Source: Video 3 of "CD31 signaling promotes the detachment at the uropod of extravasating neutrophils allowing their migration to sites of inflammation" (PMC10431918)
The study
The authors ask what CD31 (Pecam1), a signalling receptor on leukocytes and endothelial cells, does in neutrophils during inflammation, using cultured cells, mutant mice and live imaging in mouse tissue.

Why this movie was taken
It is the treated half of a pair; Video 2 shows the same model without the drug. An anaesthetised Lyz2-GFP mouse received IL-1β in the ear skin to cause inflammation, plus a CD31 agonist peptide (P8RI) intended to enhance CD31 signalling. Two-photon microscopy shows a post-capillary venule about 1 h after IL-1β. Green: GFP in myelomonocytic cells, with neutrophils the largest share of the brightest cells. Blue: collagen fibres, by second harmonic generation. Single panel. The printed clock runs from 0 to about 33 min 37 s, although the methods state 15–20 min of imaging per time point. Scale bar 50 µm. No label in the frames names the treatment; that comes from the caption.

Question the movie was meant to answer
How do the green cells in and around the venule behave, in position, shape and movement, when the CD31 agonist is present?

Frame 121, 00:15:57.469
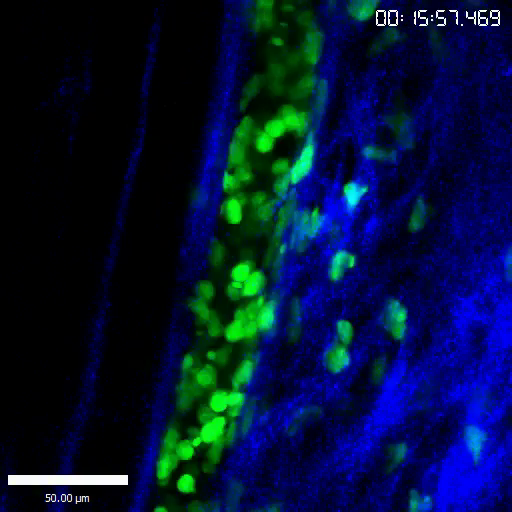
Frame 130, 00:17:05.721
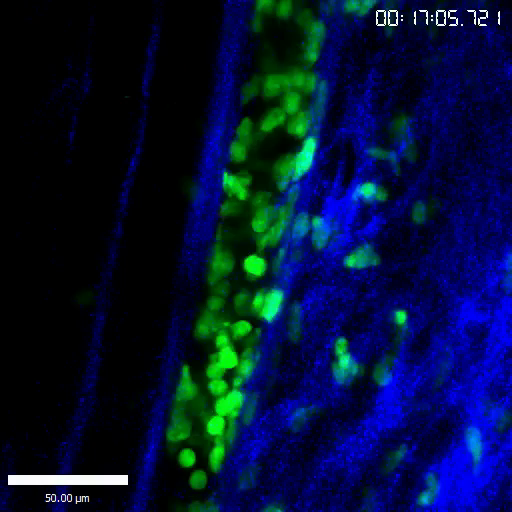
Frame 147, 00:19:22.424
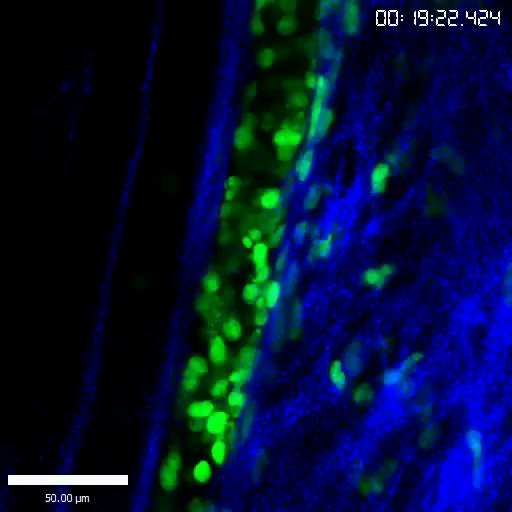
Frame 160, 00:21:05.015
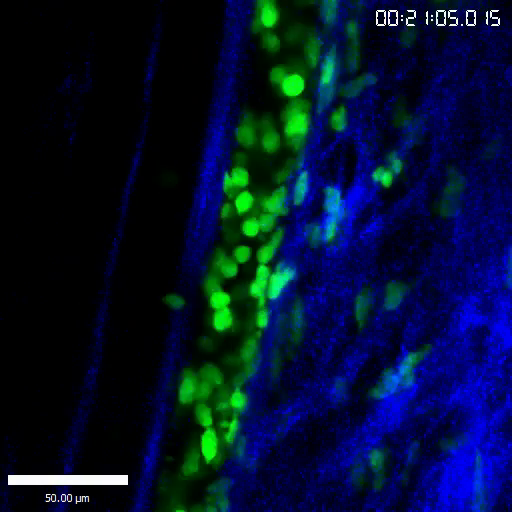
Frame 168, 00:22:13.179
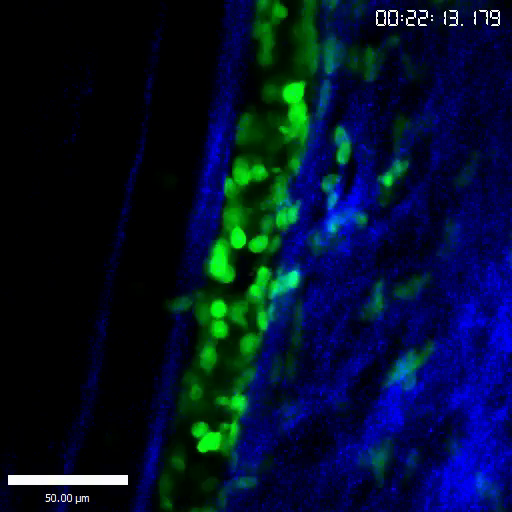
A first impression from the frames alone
A faint GFP cell may cross the dark band toward the venule and then park on its outer wall. The notes say a GFP cell appeared at the opposite border at about 19:56 and suggest an exit point or a cell entering focus. The earlier panels suggest a third origin. A very dim GFP spot lies close to the thin far collagen line at 17:05. It is progressively nearer the venule at 18:14, 18:48 and 19:22, and a brighter cell sits at the border at 19:56. By eye this is a nearly straight path of roughly 35-40 µm in about 170 s, or 12-14 µm/min, similar to the dermal leukocytes. If it is one cell, it migrated toward the vessel from outside and then held there for over 13 min. That would be abluminal recruitment or return, the reverse of emigration, and it would mean the dark band can be crossed. The identity link is inferred from dim spots 34-68 s apart.

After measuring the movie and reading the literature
"Returning" cell probably used a side vessel
The dim cell that seemed to walk back to the outside of an inflamed vein follows the same fixed curved track as cells seen at four other times in this one movie, so it was probably inside a small unlabelled side vessel joining the vein, although no vessel dye was present to prove it.

The main limit comes first: the movie has no plasma or endothelial label, so whether this cell was inside a vessel cannot be tested directly.

The first reader saw a dim green cell cross the dark band beside the venule and park on its outer wall, and proposed return from the tissue. The movement is real. A compact dim body appears beyond the far collagen line at 17:05 and moves toward the venule; a bright cell is at the border at 19:56. The path is 40.9 µm at a mean of 14.4 µm/min, but it is a slow crawl (6.4-8 µm/min) followed by two larger jumps whose identity is inferred.

The rest of the movie changes the meaning. In four other episodes, before and after, dim cells lie on the same arch; after drift correction all five of these detections are within 1.1 µm of the candidate's path. Eleven of 16 parallel strips are empty throughout. The arch meets the venule where its collagen sleeve is thinnest, in all four quarters of the movie, although the thinning is a broad trough. A separate bright cell sits at this mouth in 9 of the 30 time points before the candidate arrives. Brightness follows position on the arch in other sightings too, which can explain the sudden brightening.

A small side vessel joining the venule explains these together (inference, about 75%). The parked cell would then be held at a junction and need never have left the circulation.

Several measurements do not help. One pair of sightings steps outward. Four of nine objects in the band are off the track, two of them moving away from the venule. Other stretches of wall, especially y=110-150 and y=190-210, were also busy early. Background haze and cell orientation did not reveal a tube. Return through tissue, an exit hotspot and a lymphatic therefore remain possible.

The paper plots the feature without remark: Figure 4B has a spur leaving the dashed wall at the mouth, and Figure 4A an unarrowed cell outside it. Detachment speed was tracked outside the wall. Whether these cells entered that count is unknown.

Crawling within skin capillaries is known, as is arrest at the capillary to venule transition. Video 2, the only comparable movie, shows no such track. The result corrects one reading of one cell and adds little new biology.

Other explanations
(1) Extravascular return along one matrix channel (the reader's reading): about 8%. For: no vessel label, slow part at crawling speed, other cells do occupy the band. Against: reused arch, sleeve minimum, mouth traffic.
(2) Emigration hotspot, cells leaving through weak collagen: about 8%. For: broad sleeve trough, the outward k13-k14 pair, and 9 of 16 mouth detections not merged with the lumen at half peak. Known elsewhere. Against: the one multi-point track goes inward over 40 µm.
(3) Lymphatic or other non-blood channel: about 5%. For: no label. Against: some mouth cells are contiguous with the lumen, 7 of 16 at half peak, though 2D blur can cause this.
(4) Unrelated dim cells at different depths, or noise: about 4%. Noise is excluded by size and repetition; two different cells within the same track at 19:22-19:56 remains possible and does not change the main claim.
Separate: two dim objects move away from the venule side, (196,194) to about (170,183), then holding about 13 min, and (218,86) to (182,118). Ordinary emigration or other out-of-focus vessels; undecided.

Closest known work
Nearest: PMC4192594 (opened by passages): neutrophils adhere and crawl inside skin capillaries, take the shape of the tube and move to and fro, with 3D proof of being inside. Same: slow, elongated, confined movement in skin. Differs: S. aureus bead infection; here sterile IL-1β with agonist and an inferred vessel. Left as new: essentially nothing beyond one unproven example.
PMC6008471 (opened): leukocytes preferentially adhere after volume expansions, including capillary to post-capillary venule transitions. Same: a cell held at a likely inlet. Differs: pial vessels, vessel dye present.
PMC4504024 (opened): abluminal-to-luminal neutrophil migration through venular endothelium, nearest to the reader's reading; endothelial crossing was shown there, not here.
PMC9672103 (opened): repeated neutrophil exit at hotspots near mast cells, nearest to rival 2.
PMC7753044 (not opened, abstract only): neutrophils return to brain vessels.

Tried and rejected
Noise or compression: rejected by size and repetition. Drift as the cause of track coincidence: rejected; after registration the scatter shrank from 4.2 to 2.6 px. Random-row null of a check: set aside as post hoc. Mouth counts of a check over all 60 time points: replaced, because the parked cell supplied most of them. Seeing the tube by plasma haze: 0.113 in the tube against 0.010, 0.013, 0.066 and 0.106 in shifted strips, inconclusive. Cell orientation against path: undecided. Fixed cross-track in Video 2: none found. Videos 4 and 5: 3 h interstitial fields, not informative.

